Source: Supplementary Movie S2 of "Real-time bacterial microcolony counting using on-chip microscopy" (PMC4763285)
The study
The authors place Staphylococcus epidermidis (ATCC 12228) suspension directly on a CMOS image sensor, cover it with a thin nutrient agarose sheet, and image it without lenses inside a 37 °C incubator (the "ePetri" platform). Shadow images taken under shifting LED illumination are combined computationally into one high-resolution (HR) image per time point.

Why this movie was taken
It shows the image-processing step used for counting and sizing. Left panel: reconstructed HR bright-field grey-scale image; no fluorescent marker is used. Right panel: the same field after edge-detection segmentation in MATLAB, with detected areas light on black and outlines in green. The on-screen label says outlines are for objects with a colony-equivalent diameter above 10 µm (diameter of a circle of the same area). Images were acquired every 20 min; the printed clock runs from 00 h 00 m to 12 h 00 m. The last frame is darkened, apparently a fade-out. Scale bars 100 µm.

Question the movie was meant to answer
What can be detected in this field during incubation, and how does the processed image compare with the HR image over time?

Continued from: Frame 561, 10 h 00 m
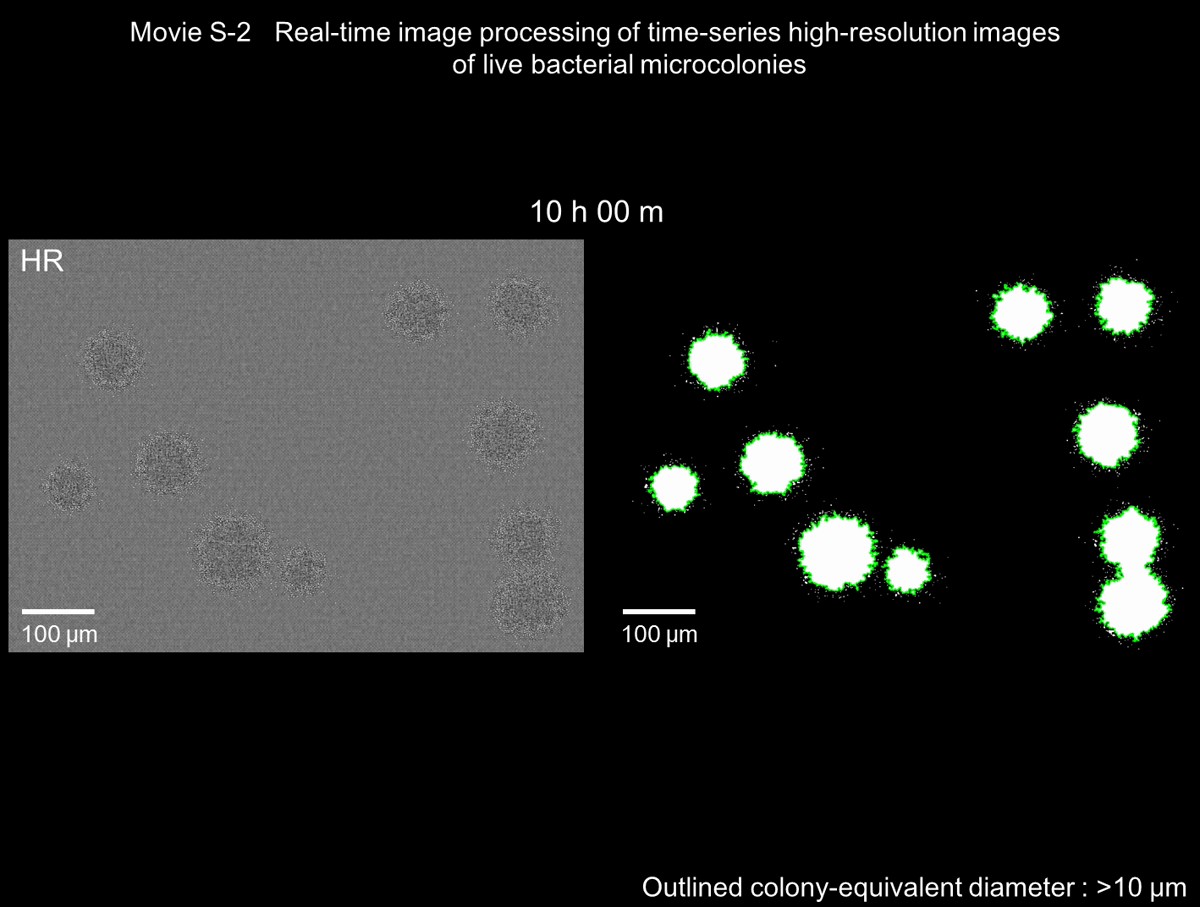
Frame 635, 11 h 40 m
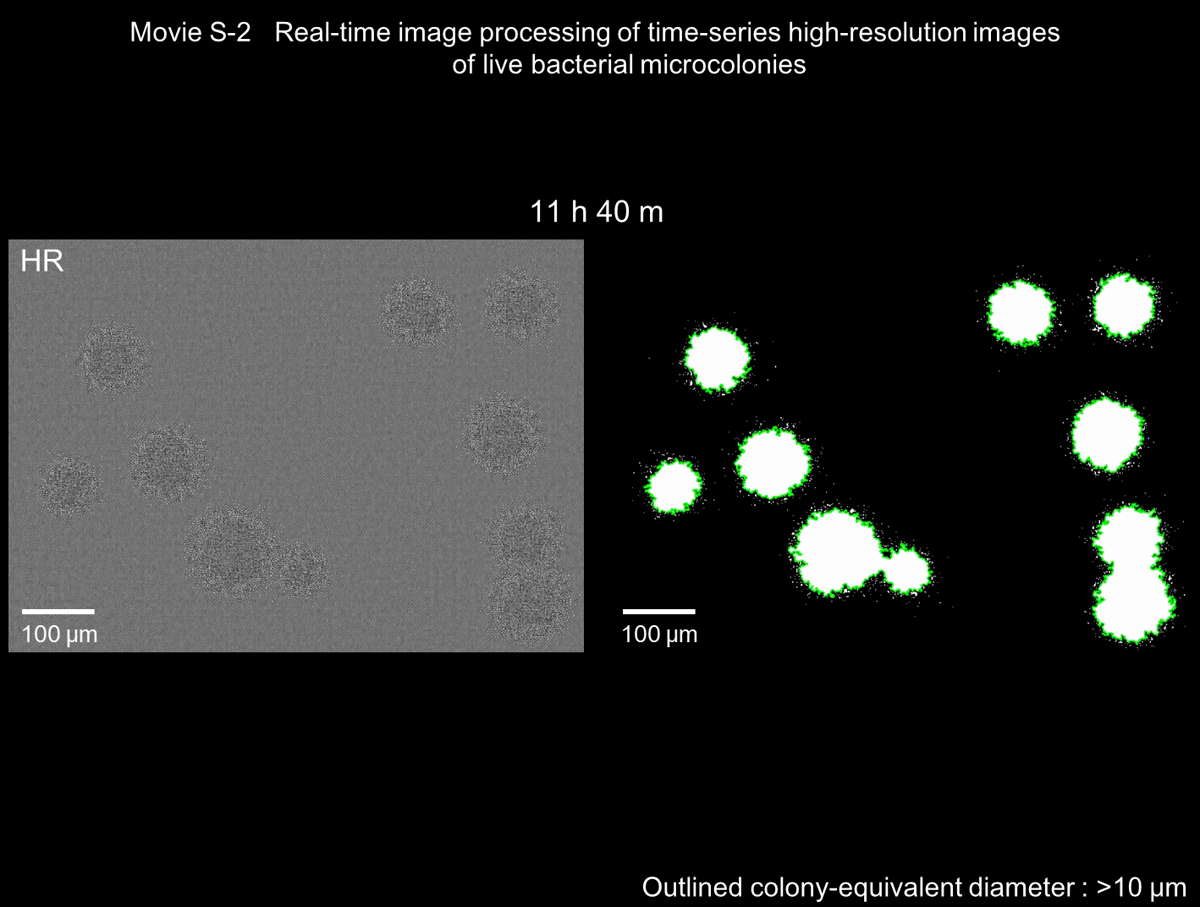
The ten microcolonies are still spreading, but their outlined rims advance more slowly again. Most gain only about 7 to 12 µm in width over 100 minutes, reaching roughly 83 to 103 µm, where they gained about 20 to 25 µm over the previous 100. The HR shadows slow as well, so the slowing is not only a segmentation effect, although they extend some 15 to 20 µm wider than the outlines, where the close-up movie shows a broadening fringe of loosened cells. Shared nutrients, oxygen or accumulating acid may be restraining division, or more daughters may be stacking under the agarose.

The largest colony, now about 115 to 120 µm wide, meets its small neighbour at about 11 h 00 m, and a narrow bridge persists. That neighbour widens by only 2 to 3 µm, whereas the isolated small colony at far left gains about 8 µm. This strengthens the hint of local competition, though its free flanks slow too, so contact alone does not explain it. The lower-right pair stays joined at a visible waist, with both lobes still enlarging, so ten colonies now yield only eight outlines.

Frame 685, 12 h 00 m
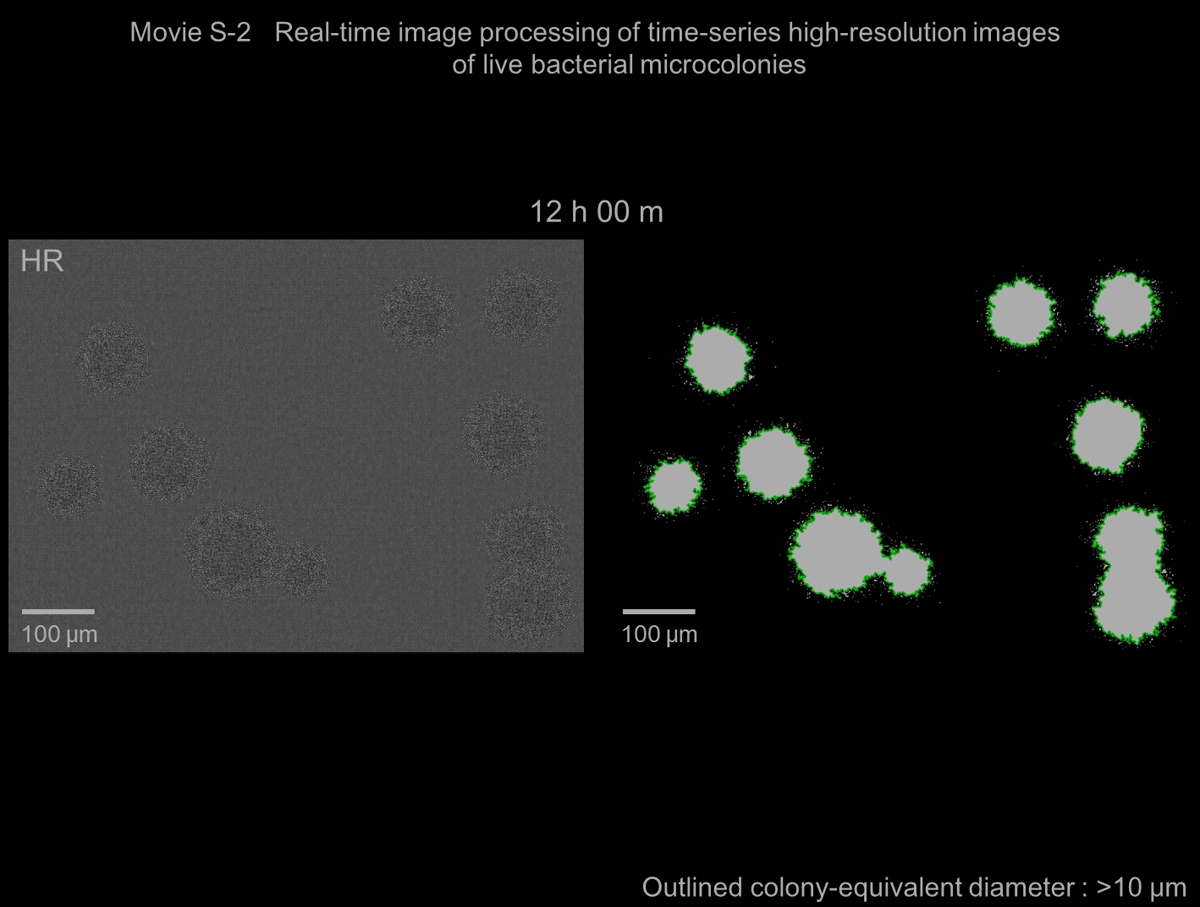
The microcolonies have almost stopped spreading visibly, gaining only about 1 to 2 µm in width in 20 minutes. That is within the roughness of any one outline, but all ten enlarge, at much the same pace as over the previous hour, so slow growth probably continues without a further sudden check. The upper-right colony's lower edge shifts inward in one place and outward in others, which probably reflects how segmentation handles loosened cells at a faint rim; the overall dimming is a fade-out and says nothing about the cells.

The clearest change is in the lower-right pair, whose waist widens from about 50 to 65 µm, while the bridge between the largest colony and its small neighbour changes little. Daughters are probably filling the waist, although edge detection could also join two faint margins.

The field ends with eight outlines from the ten colonies counted at 05 h 00 m. Those ten came from at least eleven founding cells or clumps, since the merged pair began as two separate ones, so outlined area tracks the dense body of the colonies, whereas outline number is most reliable before neighbours touch.

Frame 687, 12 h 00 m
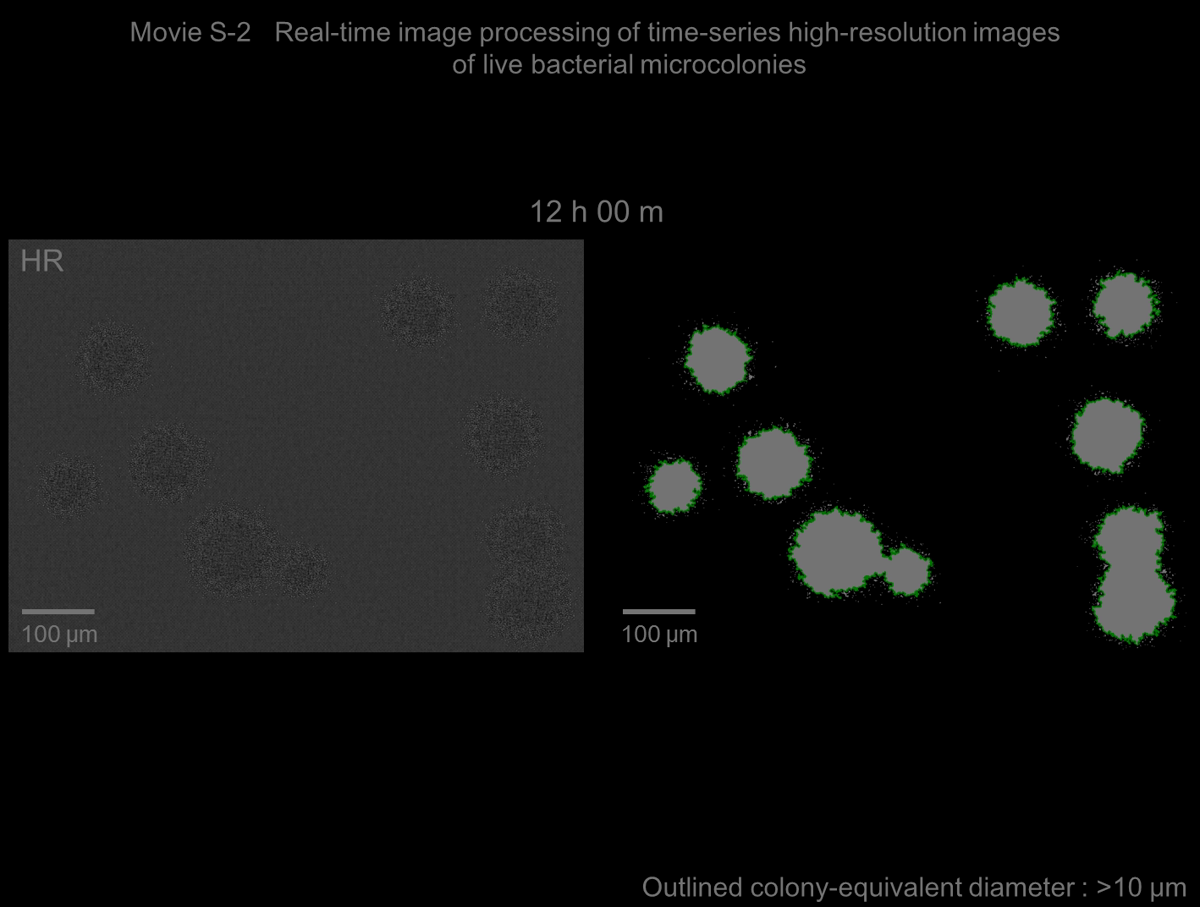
The microcolonies show no biological change here: the clock still reads 12 h 00 m, and every outline, bridge and marginal speck is the same, so this is the same time point dimmed by the fade-out. The unchanged rims therefore do not show that division has stopped, and the fainter shadows do not indicate lysis or thinning.

The last measurable growth remains the slow spread between the 11 h 40 m and 12 h 00 m images. Whether the cocci are entering stationary phase, as staphylococci do when nutrients run short or acid builds up, or are still dividing and stacking or shedding cells into a loose fringe under the agarose, would need later images or a measure of colony thickness.

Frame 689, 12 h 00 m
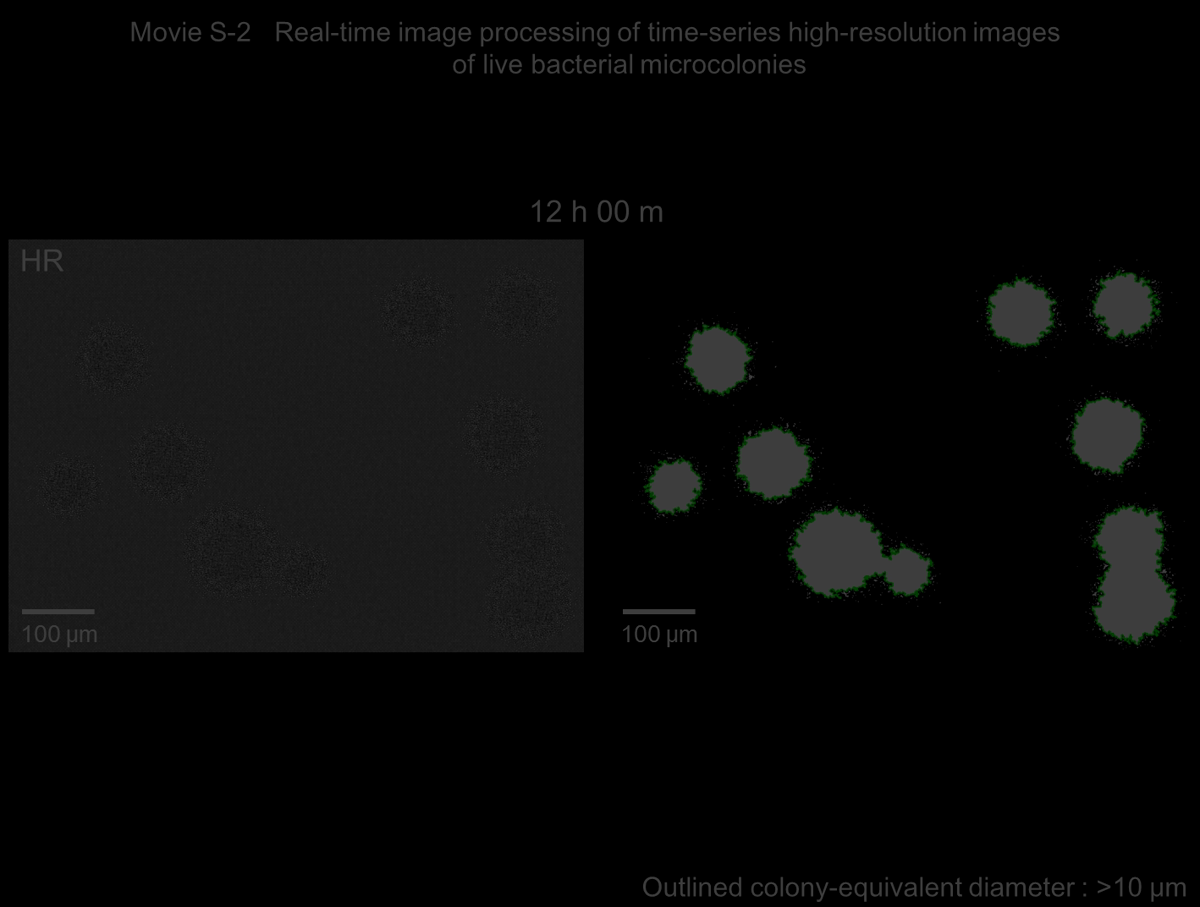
The microcolonies do not change here: the clock still reads 12 h 00 m and all eight outlines, with both contact bridges and the marginal specks, are identical, so this is the same time point under a deeper fade-out. It adds nothing about division, stacking or cell death, and the near-loss of the colony shadows in the HR image is not lysis.

The biological record therefore ends with ten sites of growth, all founded before 05 h 00 m, that spread where they began and slowed late. Their persistence and enlargement show that the founders were viable and that most daughters stayed together, with only a fringe of loosened cells around the dense colonies. Whether the slowing came from limited nutrients or oxygen, from acid, or from growth turning upward remains open, because outlined area carries no information on thickness or on the state of single cells.

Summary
Non-motile staphylococci divide where they settle, fed by diffusion from the agarose, and most daughters stay together as microcolonies. At 00 h 00 m none is detectable. From about 00 h 40 m specks recur at most founder sites, and the companion close-up movie shows two of these sites holding one and two small dots, still single at 01 h 20 m, so lag probably exceeds an hour. By 03 h 20 m, eleven fixed sites hold enlarging bodies, about six to eight cells in the single-founder colony. Ten colonies, one of them a merged pair of founders, exceed 10 µm between 03 h 40 m and 05 h 00 m, a spread probably reflecting lag or starting number. Most are about 40 µm across by 07 h 00 m, with area doubling about every 50 minutes, and about 55 to 60 µm by 08 h 20 m. Width then grows about 15 µm per hour until about 09 h 20 m and slows afterwards, to about 4 µm per hour after 11 h 00 m. By 11 h 40 m most are about 83 to 103 µm wide. Neighbours meet at 09 h 20 m and about 11 h 00 m, so the ten colonies end as eight outlines. No colony disperses, although a fringe of loosened cells spreads around the dense bodies, and no new outlined colony appears after 05 h 00 m.

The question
The movie answers this partly. Growing microcolonies are detected clearly: nothing is outlined at 00 h 00 m, and all ten outlines at 05 h 00 m match dark clusters in the HR image. At time zero the specks are mostly grain, but specks that recur from about 00 h 40 m mark most founders before they are obvious in the HR image; single frames still include debris and noise. From 05 h 00 m to 08 h 20 m, segmentation follows position, number and spread well. Later, outlines undercount touching colonies (nine at 10 h 00 m, eight at 11 h 40 m) and miss a loose rim, because HR shadows extend some 15 to 20 µm wider than the outlines by the end. Sizes follow this movie's scale bar; the close-up movie's bar makes the same colonies about 1.6-fold smaller, so absolute sizes are uncertain. Thickness, later cell number and cell state remain unknown. The dimming at 12 h 00 m is a fade-out. One field, without independent counts, cannot establish accuracy.

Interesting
1. The small colony beside the largest one widens from about 46 to 62 µm between 08 h 20 m and 11 h 40 m, while the isolated far-left colony goes from about 44 to 70 µm. Competition for nutrients or oxygen could explain this, but its free flanks slow too, and the lower-right pair kept enlarging despite contact. Confidence is low; seeding founders at controlled spacings would test it.

2. Colony spread slows from about 09 h 20 m in nearly every colony, including isolated ones. Slowing is moderately certain, because HR shadows slow as well as outlines; its cause is not. Shared depletion, acid, or upward growth could each contribute. In E. coli colonies, cells turning upright can limit spread without nutrient shortage, but there the rim speed stays constant (PMC12106844), unlike here. Confocal thickness measurements, a pH reporter and fresh or buffered medium would separate them.

3. Colonies cross 10 µm over 80 minutes, and the two that are smallest at 07 h 00 m never catch up with the others. The first and largest began as two separate founders, so starting number matters; variation in lag fits the rest, with moderate confidence, and a lasting difference in growth rate is also possible. Single-cell imaging from plating, with and without gentle declumping, would distinguish these.

